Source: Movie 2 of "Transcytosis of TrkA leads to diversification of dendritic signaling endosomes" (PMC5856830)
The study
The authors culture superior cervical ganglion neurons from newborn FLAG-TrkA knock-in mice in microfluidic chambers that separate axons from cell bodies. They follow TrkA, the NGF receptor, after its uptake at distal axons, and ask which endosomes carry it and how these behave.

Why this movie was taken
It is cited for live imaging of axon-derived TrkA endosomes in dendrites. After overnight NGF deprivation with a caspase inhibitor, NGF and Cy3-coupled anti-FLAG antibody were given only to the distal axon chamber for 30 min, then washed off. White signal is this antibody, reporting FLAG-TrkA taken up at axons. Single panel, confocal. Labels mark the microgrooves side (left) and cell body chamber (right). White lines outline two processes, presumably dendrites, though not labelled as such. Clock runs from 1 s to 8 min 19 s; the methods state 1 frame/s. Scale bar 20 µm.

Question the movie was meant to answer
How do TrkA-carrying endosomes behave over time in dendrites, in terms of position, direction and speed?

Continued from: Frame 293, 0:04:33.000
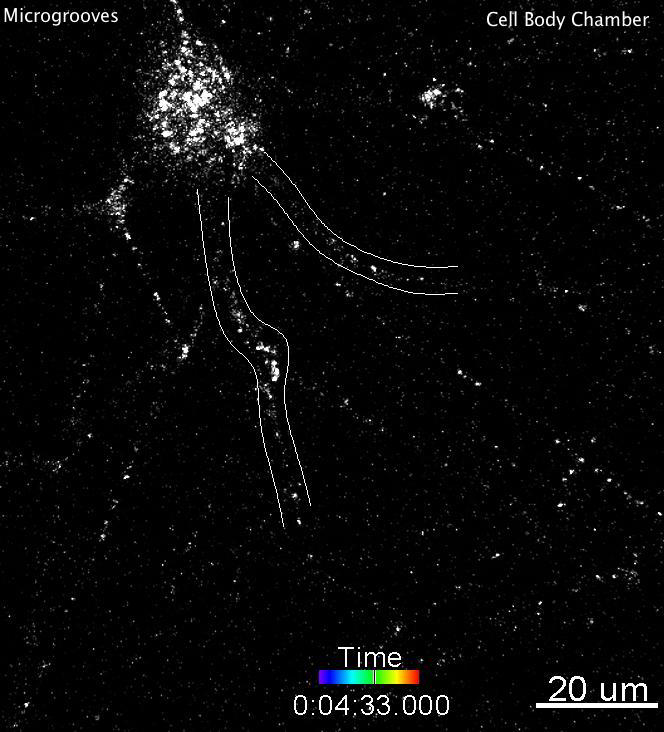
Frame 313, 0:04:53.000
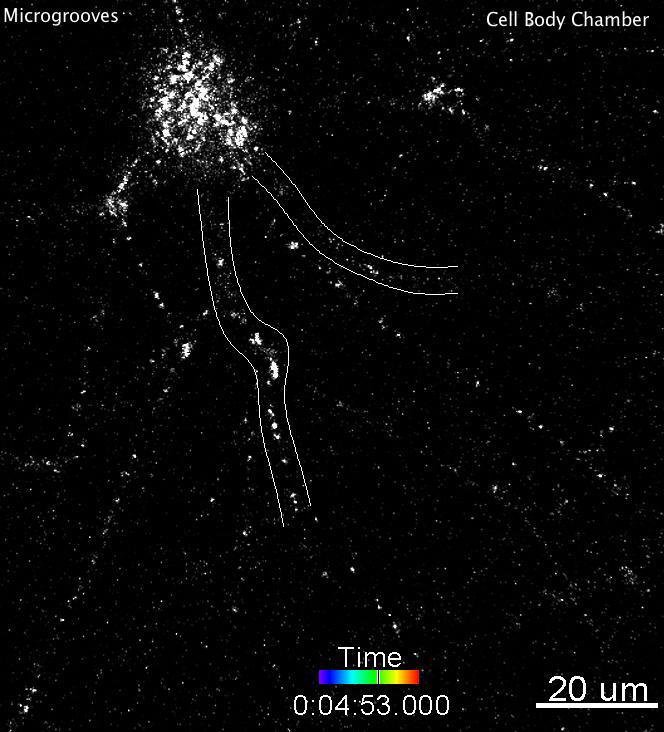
The bend in the dendrite soon resumes outward release after taking a carrier back, so TrkA endosomes pass through it repeatedly in both directions. Signal extends beyond the bright end cluster by 276 s, and one or two puncta lie about 5 µm further out by 281 s. By 293 s three closely spaced puncta occupy that stretch; the outermost of them had been parked there since before this release, so the newcomers have gathered beside it. Whether the newcomers left together or one after another cannot be told. The bright end persists throughout, so release does not empty the site. Further out, beyond the outline, carriers run in opposite directions past each other at about 283 s, while the outer parked punctum stays.

The bend's inner chain contracts late, leaving a compact inner spot separated from the outer cluster by about 5 µm. Closer to the soma, a punctum that has hardly moved for over three minutes restarts at about 279 s and creeps roughly 3 µm inward by 293 s (around 0.2 µm/s), a slow contrast to earlier runs. Even long-parked endosomes can therefore be released, although this one lies near where an unoutlined neurite meets the process and may belong to it.

Carriers in the side process shuffle locally with little net transport, and the soma remains packed.

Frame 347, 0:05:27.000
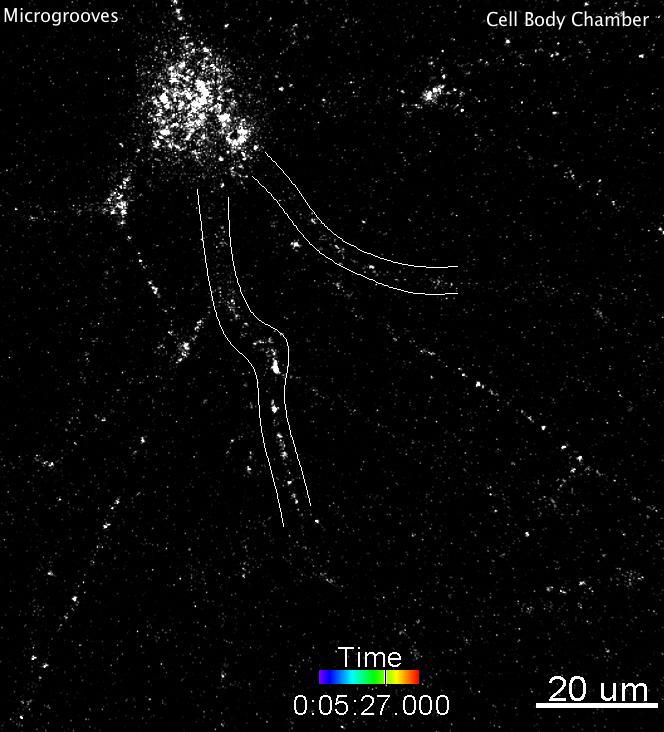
TrkA endosomes just beyond the bend gather and drift back toward it, showing that export can stall and partly reverse within seconds. The three closely spaced puncta draw together into one bright spot by about 304 s. Most of that signal then creeps roughly 3 µm inward by about 320 s (around 0.2 µm/s) and stops short of the bend's bright end, while at least one carrier separates and moves about 3–4 µm outward over the same seconds. The slow pace resembles the earlier creep in the side process and fits motors pulling against tethers or opposing motors; the later separation shows that the gathering was not a lasting fusion of all three. The punctum near the outline's far end barely moves.

At the bend, the compact inner spot loosens into a chain reaching toward the outer cluster by 299 s and later fades, so its carriers probably dispersed, although some may have joined the persistent outer cluster or left focus.

In the side process, the parked outer punctum holds its place while a carrier enters from the soma end: it is distinct about 5 µm along the process at 293 s and creeps outward to about 12 µm by 327 s (around 0.2 µm/s). Slow motion thus occurs outward as well as inward. The soma remains packed.

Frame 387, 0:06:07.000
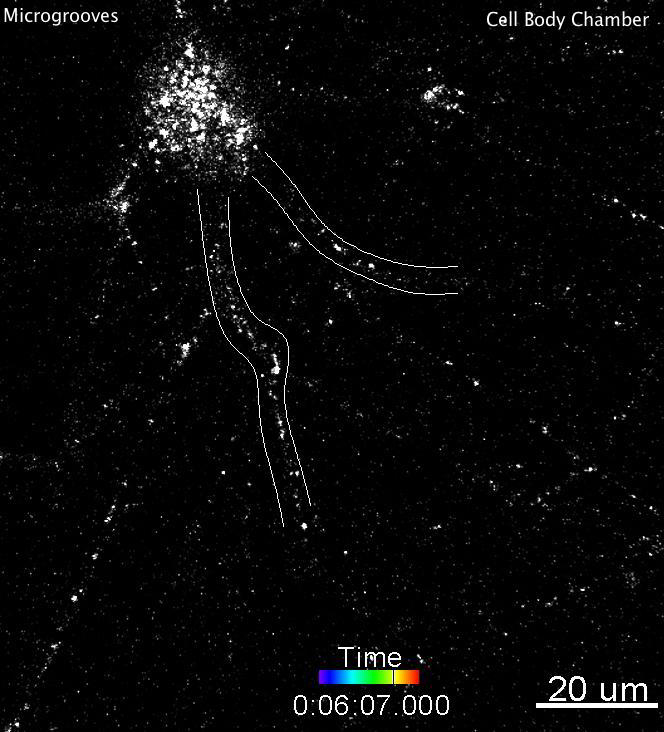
TrkA endosomes that had drifted back toward the bend now travel outward again, so that slow return was only a temporary reversal. The bright spot just beyond the bend is about 3 µm further out by 334 s and another 5 µm by 340 s (0.5–0.8 µm/s), pauses around 346–354 s and lies past the outline's far end at 367 s, about 20 µm in 40 s. It passes the long-parked punctum near the outline's end without displacing it. Neighbouring carriers make identity less than certain where paths cross. Other puncta occupy the stretch it left, while the bend's end stays bright.

In the side process, the carrier that entered from the soma end speeds up, running roughly 13 µm outward from 327 to about 350 s (around 0.6 µm/s) until it meets the parked one. The same endosome thus seems to change from slow creep to a fast run. By about 358 s a bright carrier leaves that meeting point and runs about 6 µm inward by 367 s (0.6–0.7 µm/s): either the newcomer reversing or its neighbour's companion released. A fainter punctum nearer the soma moves outward meanwhile.

From 354 s a beaded row increasingly fills the soma side of the bend. Some faint puncta there move outward, so fresh supply from the soma side probably contributes; dispersal of the bend's chain or a focus change could too.

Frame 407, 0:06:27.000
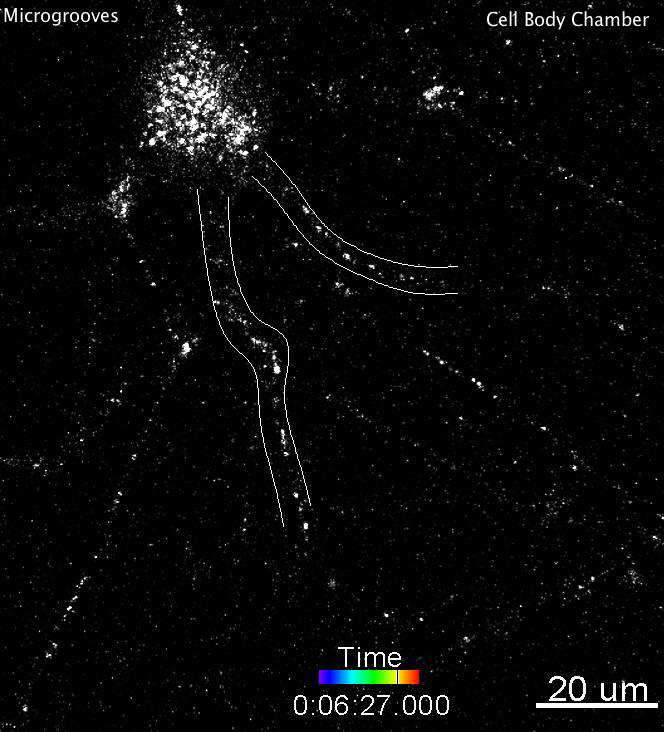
TrkA endosomes keep reversing individually, and the slow-to-fast return of one carrier is fairly clear in the side process. Its bright punctum creeps about 2 µm toward the soma from 367 to 377 s (0.2 µm/s), then probably covers another 5 µm by 387 s (0.5 µm/s). The change in pace fits a carrier pulling against a tether or opposing motors before it runs free. Other puncta become distinct behind it, one perhaps moving outward, while one further out stays parked throughout.

Past the other outline's far end, the bright punctum moves 2–3 µm outward by 377 s and is back near its starting place by 384 s, if it is the same carrier; its earlier outward run was not a lasting commitment. Closer to the bend, carriers shift roughly 3 µm outward.

The beaded row on the bend's soma side thins as a cluster gathers by 374–380 s about 4 µm inside the persistent bright end. Carriers from the row may have reached the bend, though focus change remains possible.

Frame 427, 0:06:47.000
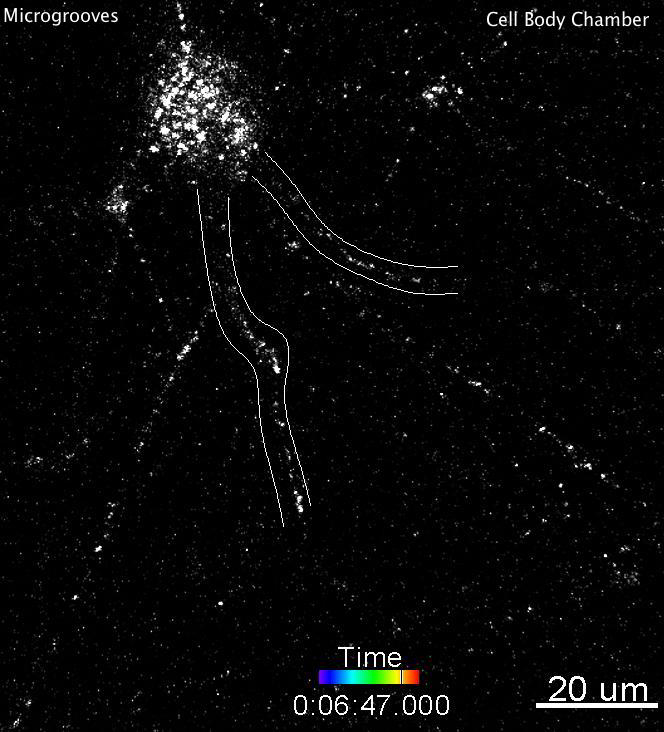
TrkA endosomes converge near the end of the other outlined process from both directions. Carriers that had lain between the bend and the outline's end run about 7 µm outward between 390 and 407 s (around 0.45 µm/s). The bright carrier beyond the outline waits until about 399 s, then moves 3–4 µm inward by 407 s (0.4 µm/s), and they meet beside the punctum parked there since filming began. At 407 s several bright puncta remain within the elongated group, which fits close packing rather than fusion. Opposite movements toward one place again point to a preferred stopping site, and the stretch behind them is left sparse, while the bend's bright end persists.

The soma may also be supplying this process: a punctum becomes distinct just inside the base at about 400 s and runs outward, covering some 8 µm by 408 s (around 1 µm/s). Its origin was not seen, so entry into focus is possible.

In the side process, the innermost bright carrier stays near its place until about 398 s and then moves about 2–3 µm further inward, dimming as it goes. Far out, another becomes distinct by 397 s and holds until 404 s, probably having come from still further out. The parked spot remains. By 407 s, carriers bunch in the middle stretch, their identities lost.

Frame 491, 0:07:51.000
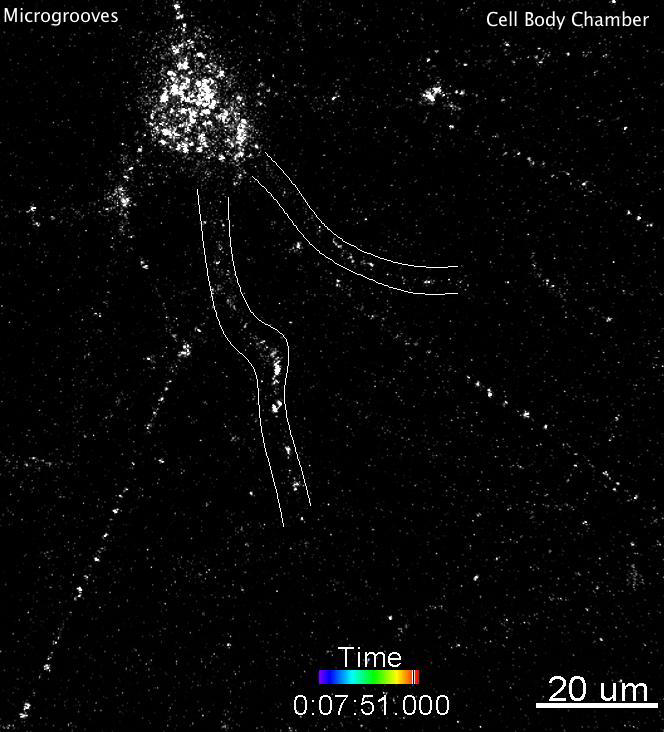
TrkA endosomes near the far end of the process with the bend turn back toward the soma, extending the carriers' earlier reversal. The elongated group's brightest part is about 4 µm further in by 418 s, holds until the early 430s, and one carrier then runs on, mainly between 438 and 446 s (about 1 µm/s), for a net 14–15 µm in 40 s. It does not reach the bend: after 446 s paths cross, one bright carrier moving outward again and another inward, the latter lying about 6 µm beyond the bend's persistent end at 471 s. Beside it by then is a carrier parked further out for some 90 s, which crept inward after 450 s. Distally the long-parked punctum remains, with few others.

On the bend's soma side, the beaded chain thins, especially after 450 s, as the persistent end elongates. Carriers probably joined that end, though focus change could contribute.

In the side process, an outer carrier arrives about 4 µm inward by 418 s, stays parked until about 455 s, then moves about 6 µm outward by 471 s, mostly in the last 9 s. A stop of more than half a minute thus ended in a run opposite to the one that preceded it. The inner parked spot persists. The soma remains packed, so no shortage of carriers is evident.

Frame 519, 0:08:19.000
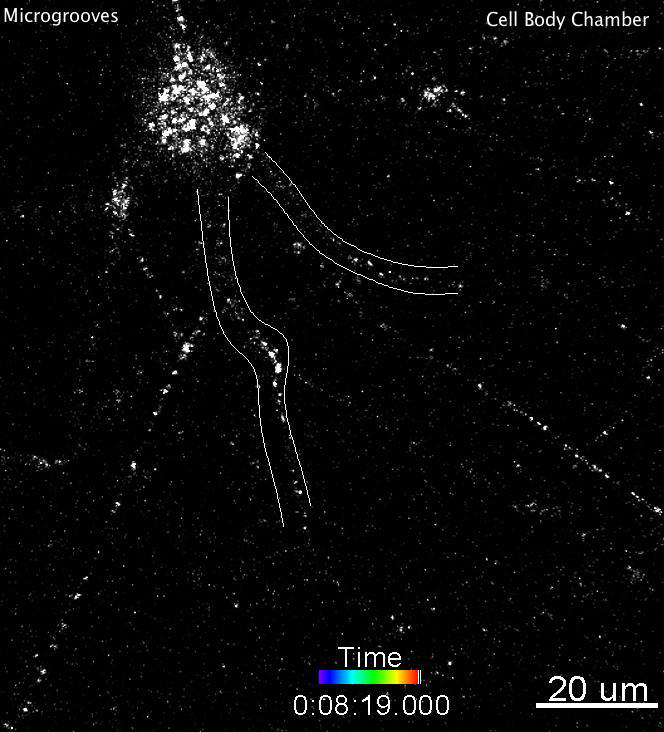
The dendrite still holds and redistributes TrkA endosomes at the bend as filming ends, with no net flow toward either end. Of the two carriers that lay close together beyond the bend, one runs about 5 µm inward and joins the bend's bright end by about 481 s, while the other stays out and only creeps 1–2 µm inward. The bright end contracts to a compact spot, and a beaded row of about 5 µm becomes distinct on its soma side, mostly after 485 s, probably as carriers gather there again. Further out, one carrier reverses and moves about 5 µm outward from 483 s, ending beside the punctum that has been parked near the outline's end throughout filming.

In the side process, two or three puncta become distinct in the middle stretch by 494 s and mostly hold or shuffle. The outer carrier that had moved outward turns back again and runs about 6 µm inward from 487 s (0.5 µm/s), toward the spot that has stayed parked since the start.

Across the movie, carriers pause, run at about 0.5–1.2 µm/s, creep more slowly and reverse individually. Dendritic TrkA endosomes therefore remain motile but often locally retained, which could prolong receptor presence there; signaling itself was not measured. The soma stays packed throughout.

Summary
TrkA is internalized with NGF at distal axons and, as other work shows, carried along microtubules to the soma and onward into dendrites. Labelled endosomes have already reached the soma at 1 s, and it stays packed with them to 8:19. Far fewer occupy the two outlined dendrites, where each carrier pauses, runs or reverses largely on its own.

A few endosomes or tight clusters stay parked for the whole film: one in the side process, one near the far end of the other and the bright outer end of its bend. Others move past them. In the side process, the initial cluster separates by 34 s, while another carrier runs back to the process base by 51 s; one enters from the base after 4:50, runs out to the parked spot by 5:50, and a bright carrier runs inward from there. In the other process, the bend releases carriers at 1:13, 3:18 and 4:36 and takes them back, as at 4:29 and 8:01. A distal endosome parked since the start restarts inward at 2:23. Carriers converge near the outline's end by 6:47, then mostly return by 7:51. One carrier leaves sideways after 2:30 along a thin process that may be a branch or another neurite.

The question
Largely answered for individual carriers. Dendritic TrkA endosomes alternate pauses of seconds to minutes with runs of several to about 20 µm, at about 0.5–1.2 µm/s in both directions, plus slower creep near 0.15–0.3 µm/s. Clear examples are the inward run to the base of the side process (26–51 s), the outward excursion beyond the bend and its return (34–76 s), the fast export (1:13–1:25), the round trip from the bend (3:18–4:33) and the run past the outline's end (5:29–6:07). Neither process shows a lasting net flow, and the bend is occupied at 1 s, 1:29, 3:21, 5:27 and 8:19.

By contrast, an unoutlined neurite beside the soma carries mostly one-directional traffic at about 1 µm/s. Crowding and crossing paths still prevent a reliable count of moving fractions or directional bias in the dendrites. Speeds rely on the displayed clock, and dendrite identity is the authors' label, with no dendritic marker shown. Motors and signaling were not shown.

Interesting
1. *Some places retain endosomes.* Carriers gather at the bend, leave and return, while a bright spot persists at its outer end; arrivals also stop beside parked endosomes elsewhere. These places could be branch points, synaptic sites, microtubule discontinuities or simply thicker regions. I am fairly sure of the retention but not its cause. Imaging many dendrites with microtubule, actin and postsynaptic markers would test this.

2. *Carriers have a slow mode.* Creep at 0.15–0.2 µm/s precedes or interrupts faster runs, in both directions, most clearly in the side process at 4:53–5:50 (outward, slow then fast) and 6:07–6:27 (inward). It could reflect opposing motors, tethers or unresolved brief steps. I am fairly sure of the mode, not its cause. Faster single-particle tracking with acute dynein, kinesin, myosin or actin inhibition would help separate these.

3. *Endosomes cluster, and fusion is unresolved.* Spots merge visually and resolve again in the side process, as at 77–83 s, and beyond the bend at 304–320 s. At the bend, neighbouring spots converge after about 3:00 into a bright end that persists, which could be tight packing or fusion. Titles of the study's companion movies present putative fusion and fission in dendrites, so both were considered; this movie alone cannot decide. Confidence is moderate for separation and low for exchange. Two-colour TrkA cohorts with super-resolution or correlative electron microscopy could distinguish contact from fusion.

